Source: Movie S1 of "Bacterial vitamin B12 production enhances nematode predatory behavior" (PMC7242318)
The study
The authors grow the nematode Pristionchus pacificus, which can eat bacteria and also prey on other nematodes, on different bacterial diets, and test whether diet changes how it behaves towards larvae of another nematode, Caenorhabditis elegans.

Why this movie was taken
It illustrates the behaviour scored in the predation assays. In the paper's assays, young adult P. pacificus with the wide, two-toothed mouth form are put on an agar plate without bacteria, on which C. elegans larvae have been spread as prey, and are watched under a light stereomicroscope. The large worm should be the P. pacificus adult and the small worms the C. elegans larvae. Single greyscale transmitted-light view, no fluorescent marker. The text cites the movie where it describes predators grown on the standard E. coli OP50 diet, but the caption gives neither diet nor strain, so these are not certain. No clock or scale bar is printed; frame interval, playback speed and magnification are not stated, and many frames in the file are repeats.

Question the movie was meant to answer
What does the adult do when it meets larvae, and what is the state of each larva afterwards?

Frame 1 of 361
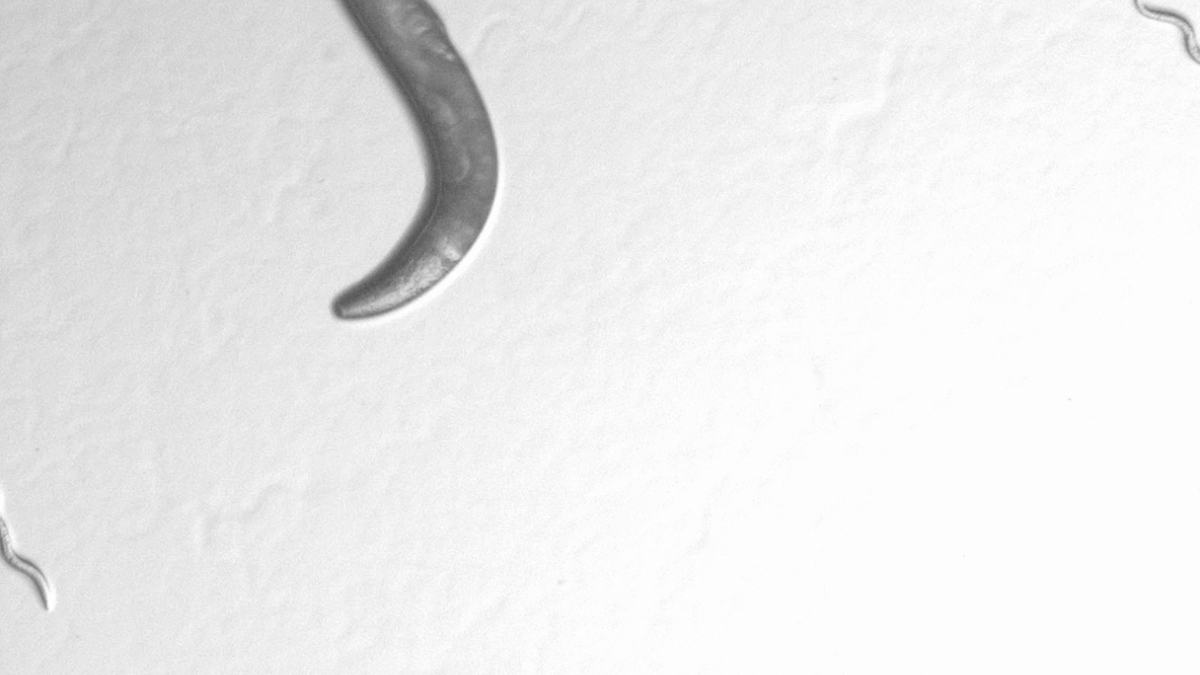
A predator and its prey share bare agar: an adult that should be *Pristionchus pacificus*, and much smaller worms that should be *Caenorhabditis elegans* larvae. From other work, the wide-mouthed *P. pacificus* form carries a large dorsal tooth and an opposing right subventral tooth. It detects prey largely through contact at the nose, then bites by coupling tooth strokes to pharyngeal pumping, a switch that involves serotonin. A larva is a pressurised tube, so a bite that pierces its cuticle can let body contents leak out and end its movement. Biting, killing and feeding are separate steps, and an adult may kill without eating. The assay asks which steps follow each contact, and how diet shifts them.

At this moment the predator is touching no prey. Its visible free end is probably the head, because it is blunt, with a paler stretch that fits the pharynx ahead of the darker, granule-filled intestine, whereas the adult tail tapers to a fine point. The teeth are not resolved. The body is bent in a deep curve, as in crawling or turning. Two larvae lie at the far margins, their visible parts gently wavy and without obvious damage, but one still frame cannot show whether they are moving.

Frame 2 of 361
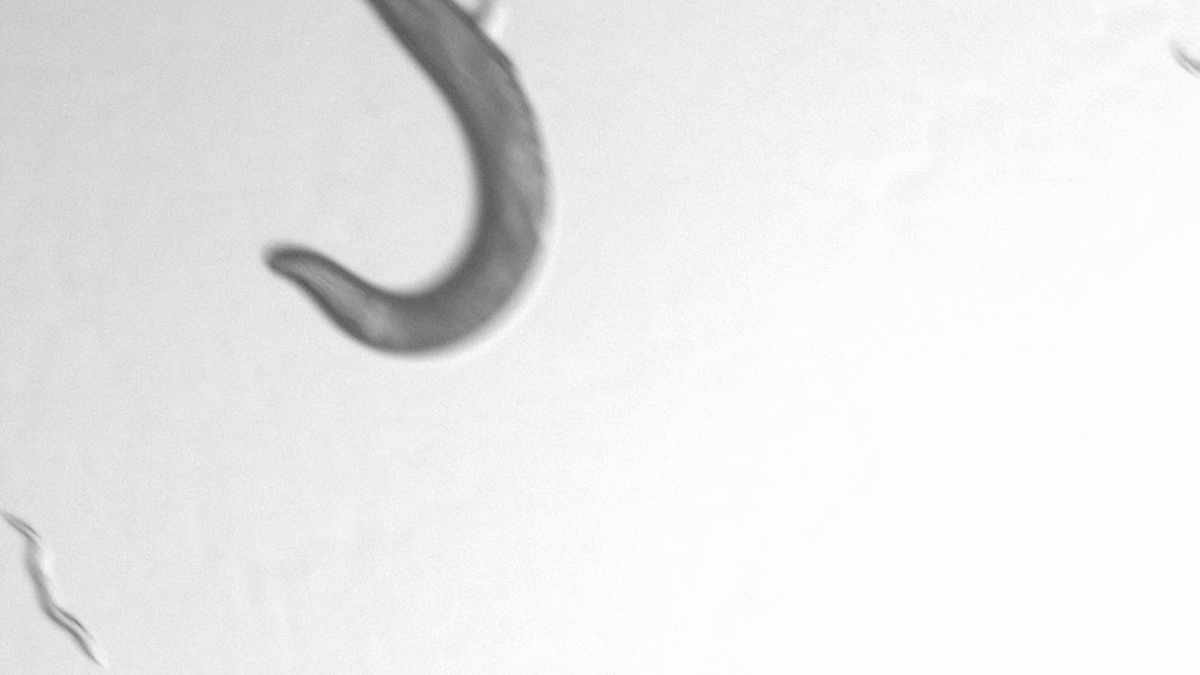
The adult crawls forward by sending a bend back along its body. Judged against the agar texture, since the whole view has shifted, its nose and the pale boundary between pharynx and intestine advance by roughly one pharynx length, while the deep bend stays almost fixed on the agar. Body segments are sliding through the same curve, which supports the earlier identification of this end as the head. The head now begins to flex the opposite way, starting the next bend. In nematodes generally, alternating dorsal and ventral muscle contraction drives this, with the agar resisting sideways slip.

The nose has met neither larva, so no bite is possible yet on those two. Both larvae shift about as much as the agar, so they have hardly crawled over this unknown interval; the nearer one keeps a wavy, intact outline. A small bright object now lies beside the adult's trunk, perhaps another larva, but well away from the mouth. Softer focus hides the teeth.

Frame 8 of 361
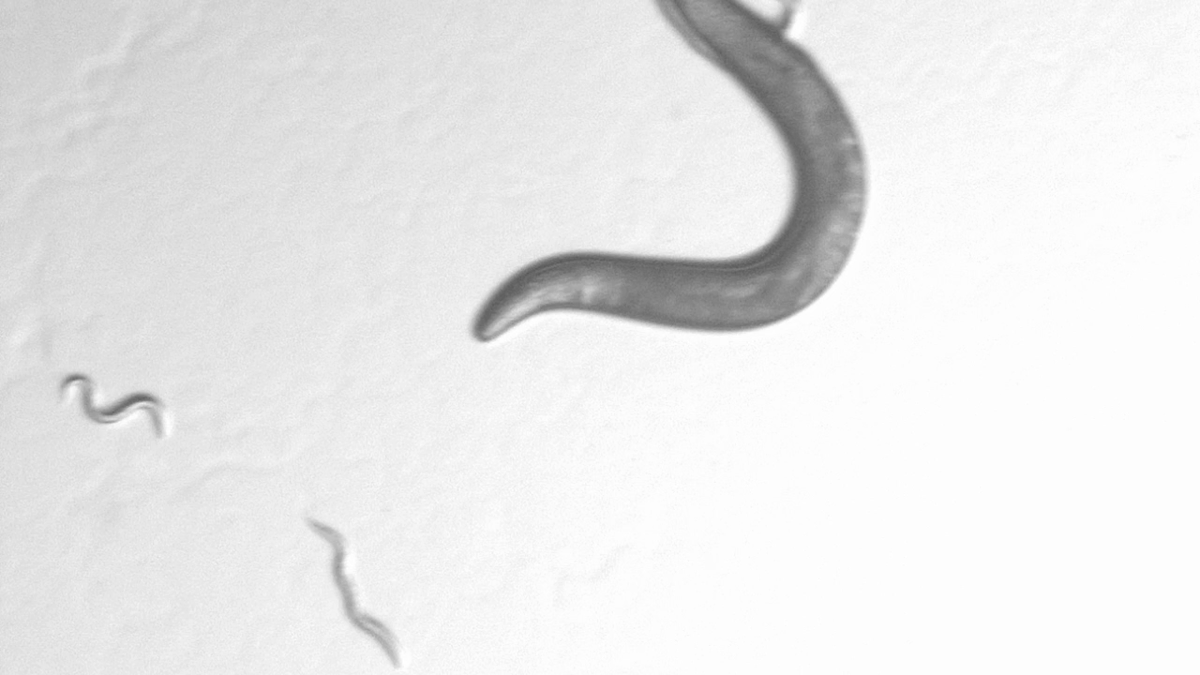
The adult crawls on toward the nearer larva. Relative to the agar, its nose advances by about another pharynx length, closing roughly a third of the gap to that larva. The trunk again slides through a deep bend that stays almost fixed, while the head bend begun earlier has developed into a full opposite curve, as expected when body-wall muscle contracts alternately on the two sides. The heading could be chance; nothing here shows that the predator has sensed prey.

The nearer larva holds almost the same place and shape, so it is barely crawling, but stillness alone does not distinguish a resting larva from an injured or dead one. Another small worm, strongly curved, is visible because the view moved, so its own movement cannot be judged. The bright object beside the trunk stays put as the adult slides past, so it is probably not part of the adult; a larva remains possible. No bite has occurred in view.

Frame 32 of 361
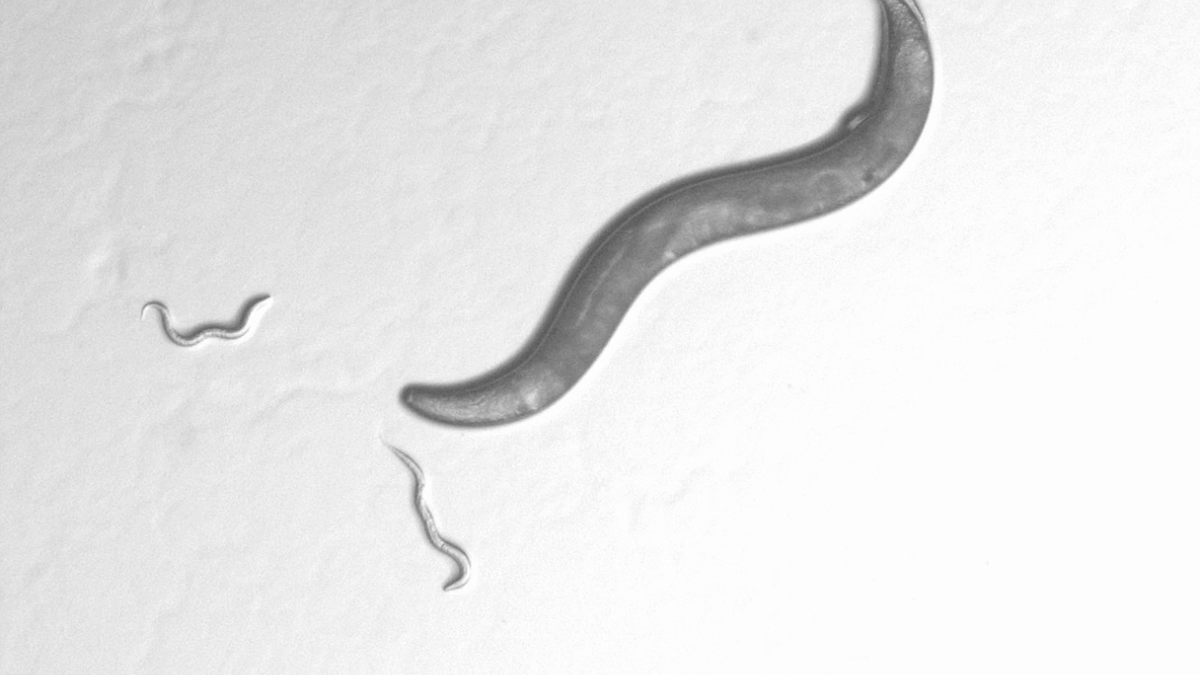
The predator reaches its prey's immediate vicinity while crawling, but shows no sign of having bitten. The adult's head first flexes toward one side, then swings back as the next body wave starts. Its nose gains somewhat under two pharynx lengths on the agar and ends just off the nearer larva's finely tapered end, probably the tail. A narrow gap remains, so the nose-contact cue thought to trigger biting has probably not been delivered, and the swing fits ordinary crawling as well as pursuit.

Both larvae are alive: the nearer one keeps its place but curls its far end into a hook, and the other swings one end from one side to the other. This settles the earlier doubt about whether the nearer larva was dead.

The bright object beside the trunk shows a slender, hooked outline, so it is probably a larva. A second slender worm lies flat against the adult's other flank, its tapered end beside the adult's own thin tail; the small bulge that then appears on that flank is probably its other end lifting free. The adult slides past both without halting. Only its trunk and tail touch them, not its mouth.

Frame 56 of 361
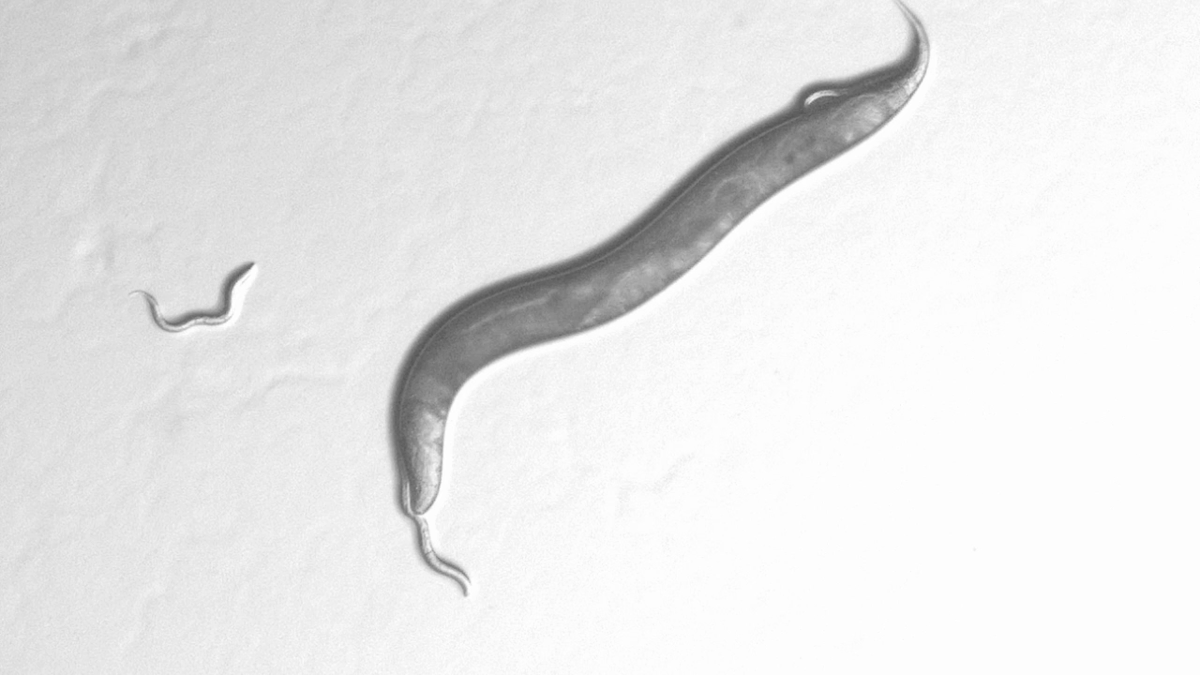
The predator makes its first contact with prey in view: its head sweeps toward the nearer larva, and its nose meets the larva's tapered end. Instead of recoiling, the adult pushes its nose along the larva, so that it now lies about halfway along the prey, with the thin end trailing beside the adult's head. Nose-contact sensing could now trigger biting, but the sweep also fits the next crawling bend.

A bite is possible but unconfirmed: teeth and pharyngeal pumping are unresolved, and the larva shows no visible break or leakage. After contact, its free end bends and straightens while shifting away from the adult, which suggests it is alive, though pushing could add to this. The second larva also flexes one end.

The worm lying against the adult's trunk is left behind as the adult slides past: its lifted end opens and closes a small loop and slips tailward relative to the body. That movement suggests a living larva held there by the surface water film. It touches only the trunk and draws no attack.

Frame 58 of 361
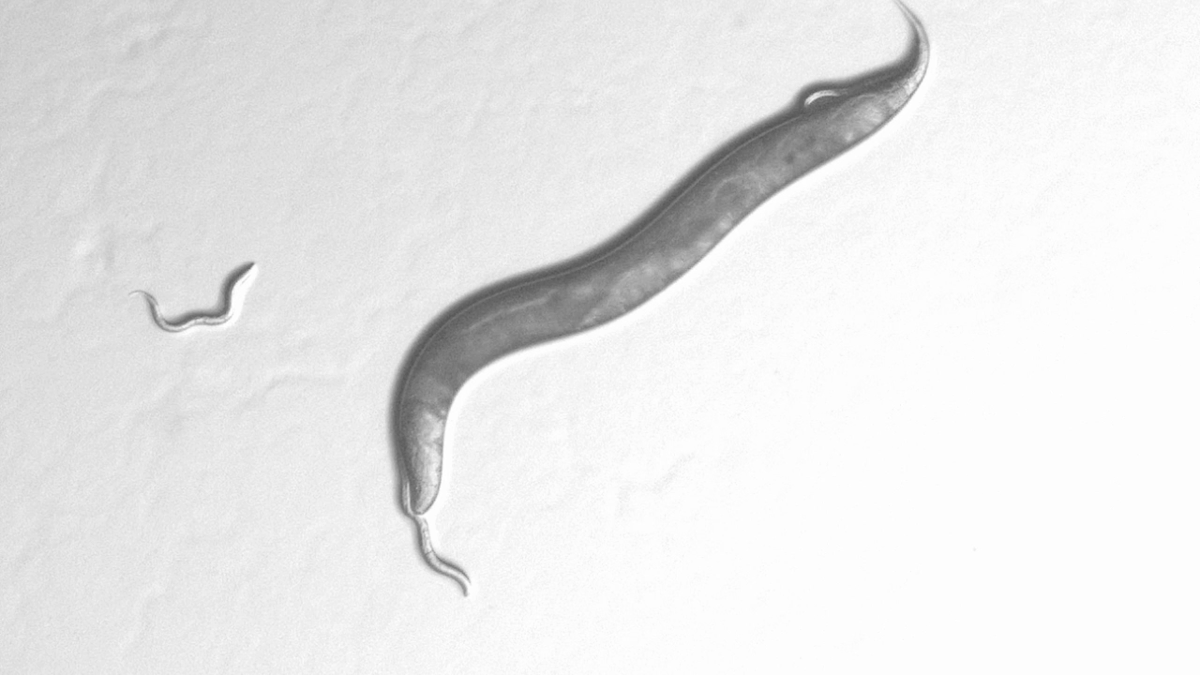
The predator and larva show no change beyond image noise: the adult's nose still rests against the larva's mid-body, with the thin end alongside its head. The larva's free end, the second larva and the object beside the adult's tail region also hold their shapes.

Because many frames in this file are repeats, this stillness is not evidence that the adult has stopped crawling to bite, that it is gripping the larva, or that the larva has been paralysed. The contact needed to trigger biting is still in place, but the larva's visible outline remains unbroken and no contents leak out, so a bite is still unconfirmed. Any wound at the contact point itself would be hidden by the adult's mouth.

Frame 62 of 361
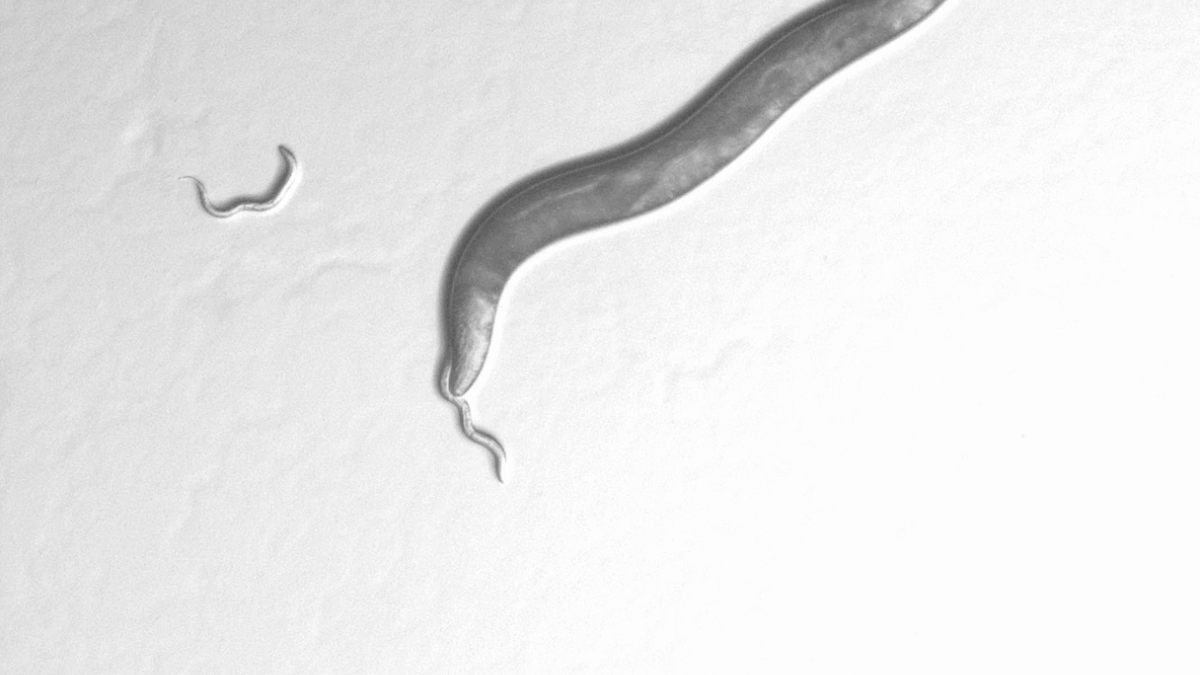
The adult has probably stopped crawling and is holding its mouth against the prey. Measured against the agar, its trunk and its pharynx–intestine boundary stay almost in place, and only the nose shifts, by less than a head width. The second larva curls one end more tightly over the same interval, so real time has passed and this is not just a repeated frame. Such a pause on contact fits a switch from locomotion to biting, known in this species to couple tooth strokes to pharyngeal pumping, though a brief pause to probe the prey would look similar.

The adult's head tip now looks narrower, perhaps from head-muscle contraction or slight rolling. The larva stays at the mouth, its thin end bowed beside the predator's head, while its free part bends more sharply. That suggests a living, struggling larva, although tugging by the predator could also bend it. No leakage or break is visible, so a bite is more likely but still unproven, and killing is not shown.

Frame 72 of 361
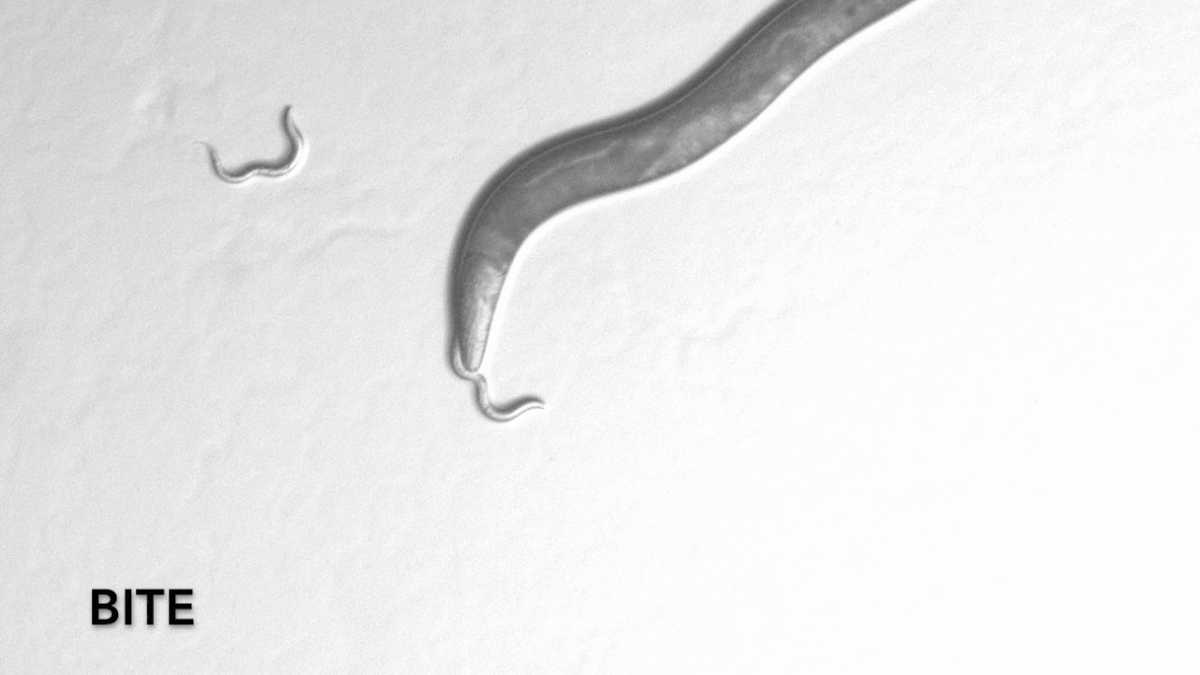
The predator is biting: the authors label this contact "BITE", which settles my earlier doubt about how they scored it, although the teeth and their strokes are still not resolved. The adult keeps its crawling posture and barely moves against the agar, with its nose pressed to the larva's mid-body. This supports the switch from locomotion to biting, probably tooth strokes coupled to pharyngeal pumping. Its head is slightly straighter, perhaps as muscles brace or push the mouth against the prey.

The larva is still alive. Its free part swings to one side and bends into a hook, while the thin part stays bowed beside the predator's head. Because the predator's nose hardly shifts, tugging explains this poorly, so the larva's own body-wall muscles are probably bending it in escape. The larva kinks at the mouth, but no leakage is visible, so piercing, killing and feeding remain unshown. The second, untouched larva uncurls one end.

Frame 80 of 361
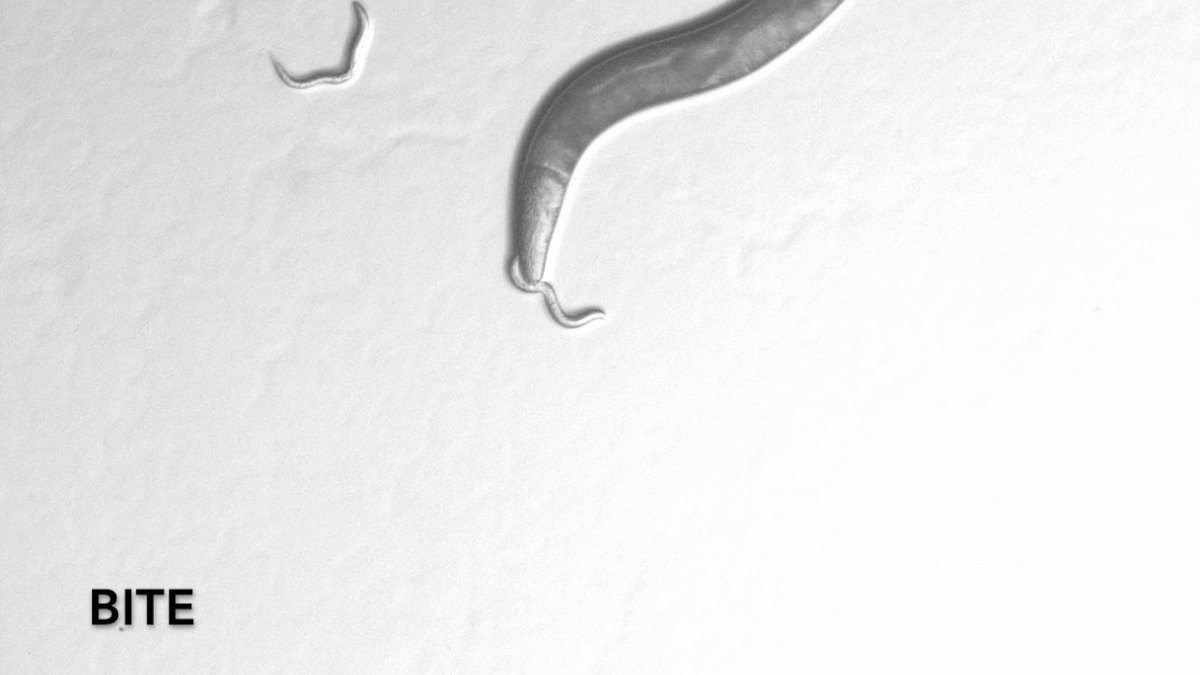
The predator keeps its bite on the prey, and the larva is still able to struggle. Judged against the agar, the adult's nose and trunk hardly move, and its mouth stays at the same point on the larva's mid-body. Crawling therefore remains suppressed while contact lasts, as expected if the adult is repeatedly working its teeth and pharynx, though neither motion is resolved.

The larva's free part swings away from its hooked posture into an opposite bend, then returns almost to the first shape. With the predator's nose this steady, that reversal strengthens the case for active bending by the larva's own muscles, so nerve and muscle on that side of the bite still work. The thin end remains looped beside the adult's head, with no clear independent movement. The larva is sharply kinked at the mouth, but no leakage is visible: it has been bitten by the authors' score, yet is not visibly killed or eaten. The untouched larva also flexes slightly.

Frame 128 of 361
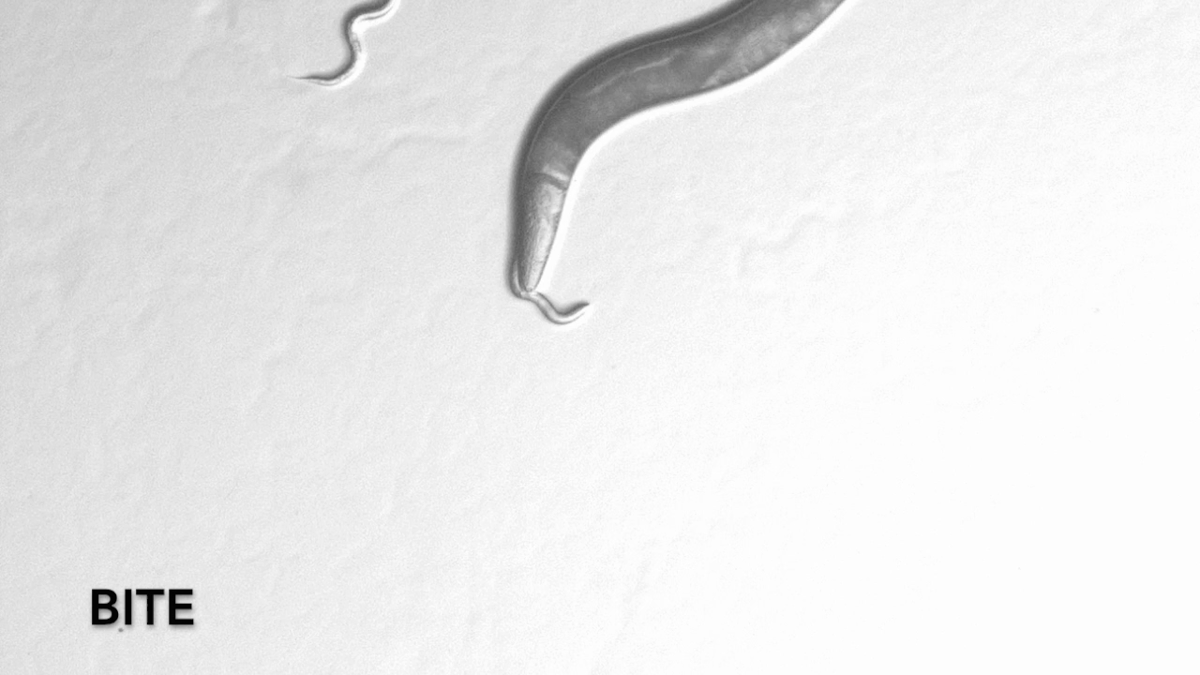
The predator keeps its bite on the larva without subduing it, and its mouth probably works toward the larva's head end. The free part in front of the mouth shortens from somewhat over two-fifths to about a third of the larva's original length, and a faint cross-band in the prey, probably its pharynx–intestine junction, comes to lie closer to the mouth. Contraction of the larva could add to this. Against steady agar, the predator's nose and pharynx–intestine boundary creep forward together by only about a tenth of a pharynx length, with small sideways head flexes, so ordinary crawling stays suppressed. Repeated biting would fit, though tooth strokes and pumping remain unresolved.

The bitten larva's free part bends one way, swings back, curls into a hook and then partly opens. The early reversals, much larger than the predator's movement, show that its muscles still work, although the swings become smaller. The probable tail side now lies flatter along the predator's head, which the adult's push could explain without active movement. The larva looks pinched at the mouth, but no contents leak out, so killing and feeding are still not shown.

The untouched larva bends in waves and begins to move off, its tapered end trailing, which fits ordinary forward crawling.

